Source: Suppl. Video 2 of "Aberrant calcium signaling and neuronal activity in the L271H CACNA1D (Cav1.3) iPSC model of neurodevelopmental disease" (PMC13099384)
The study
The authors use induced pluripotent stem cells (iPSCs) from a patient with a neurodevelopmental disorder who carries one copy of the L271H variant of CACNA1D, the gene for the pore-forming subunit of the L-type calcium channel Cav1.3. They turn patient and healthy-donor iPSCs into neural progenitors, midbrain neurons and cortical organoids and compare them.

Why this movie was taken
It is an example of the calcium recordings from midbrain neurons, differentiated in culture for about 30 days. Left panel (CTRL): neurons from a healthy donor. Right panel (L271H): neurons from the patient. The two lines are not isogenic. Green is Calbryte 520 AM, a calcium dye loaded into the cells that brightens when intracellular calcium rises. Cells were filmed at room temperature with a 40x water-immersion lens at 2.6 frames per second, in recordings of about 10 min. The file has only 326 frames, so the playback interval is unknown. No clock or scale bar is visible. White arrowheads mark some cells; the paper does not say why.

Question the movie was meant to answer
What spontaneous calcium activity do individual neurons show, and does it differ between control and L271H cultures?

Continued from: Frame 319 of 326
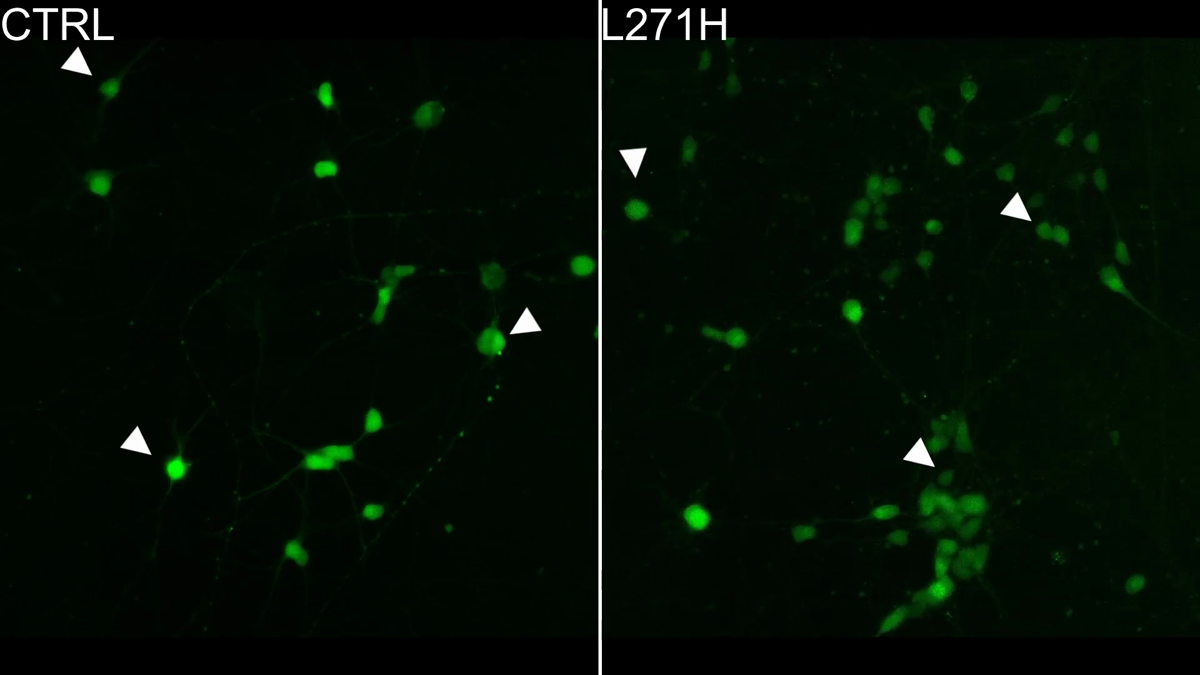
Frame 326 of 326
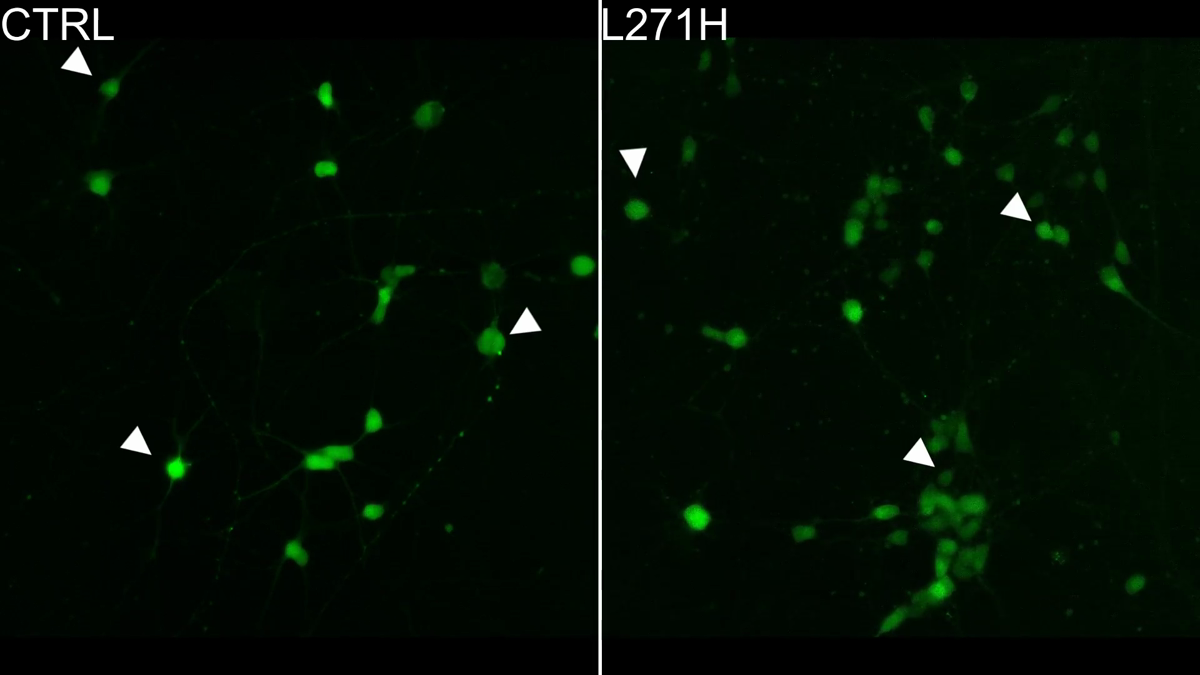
The branched, marked control neuron is still clearing its previous load when it fires again. Its soma dims to frame 320, then soma and branches brighten at 321 to 322, and the branches are empty by 324 while the soma is still fading at 326. Refiring about six frames after the last onset, before full recovery, again suggests that varying drive rather than clearance sets its spacing. The bilobed soma peaks at frame 320 and drains, and the right-hand marked soma clears its frame 318 load.

In the patient culture, the paired neuron brightens over the last two frames by nearly half while the neighbour touching it barely changes. This is its sixth rise, onset only, since the movie ends before recovery.

Overall, single cells in both cultures generate mostly independent transients, without a visible network burst. The three marked control neurons and the bilobed cell each fire some 30 times or more, against four to nine clear events in each marked L271H cell. This field therefore gives no sign that L271H makes neurons fire more often; it suggests the reverse, but one field per line, with different density and non-isogenic donors, cannot establish it.

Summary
These human midbrain neurons admit calcium without being stimulated, probably when spike bursts open voltage-gated channels. Pumps, exchangers and stores then clear it. Store release could contribute. Several control neurons are active from the first frames to the last. The branched, marked cell fires about 35 times, at gaps of 3 to 28 frames (median 9), including a dense run at frames 243–265 and then silence until 293. The bilobed soma loads about as often and more regularly; the right-hand marked soma fires about 30 times, on one side only, and the upper marked soma shows about as many smaller rises. Somata lose half their load in about four frames, roughly 1.5 or 7 seconds depending on how the file was sampled.

Marked L271H neurons fire less often but throughout: the cluster-edge cell clearly near frames 10, 58, 73, 94, 110, 151, 169, 253 and 283, with weak rises near 183 and 219; the paired cell from 6, 66, 132, 205, 238 and 325; the round cell from 20, 98, 222 and 247. Neither culture shows a synchronous network burst, and onsets in different cells coincide no more than chance predicts.

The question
The movie answers this partly. It shows clearly that individual neurons in both cultures generate spontaneous, independent transients. The difference in tempo is plain and does not rest on one cell: the three marked control neurons and the bilobed cell each fire some 30 times or more, each marked patient neuron four to nine times. By one criterion applied to all somata, roughly 8 of 19 control cells and 9 of 49 patient cells show fast rises, though crowded patient cells are harder to separate. Nothing suggests that L271H increased event frequency here. Yet this is one field per line, and cell density, arrowhead selection and donor background also differ, so the movie cannot establish a genotype effect. Nor can this dye, without calibration, reveal a steady difference in resting calcium, and display limits and incomplete recovery in control cells make event sizes hard to compare.

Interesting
1. The branched control neuron's neurites lose calcium before its soma: half the signal goes in one to two frames, against about four (frames 121, 133, 178 and 229–237). Their high membrane-to-volume ratio probably speeds extrusion. I am moderately confident, because near-saturation could exaggerate the somatic lag. Faster imaging at lower gain, with pump or exchanger inhibitors, would test this.

2. Control cells keep different rhythms side by side. The branched cell is irregular, sometimes refiring before recovery (frames 163, 198, 232 and 321) and once silent for 28 frames, while the bilobed cell cycles steadily through that silence. Varying intrinsic or synaptic drive, rather than clearance, probably sets the timing. I am confident of the difference but not of its source. Patch recording during imaging, with synaptic blockers and then an L-type blocker such as isradipine, could separate the causes.

3. L271H events differ between cells. The paired and round cells often build or hold calcium for several frames (frames 21–25, 66–73 and 205–212), whereas the cluster-edge cell usually jumps within one or two frames and decays (frames 10, 151 and 169). Long spike trains, store release or slow channel inactivation could produce the plateaus. I am fairly confident of the shapes, with low confidence in the cause. Isradipine, store depletion and an isogenic corrected line would help.

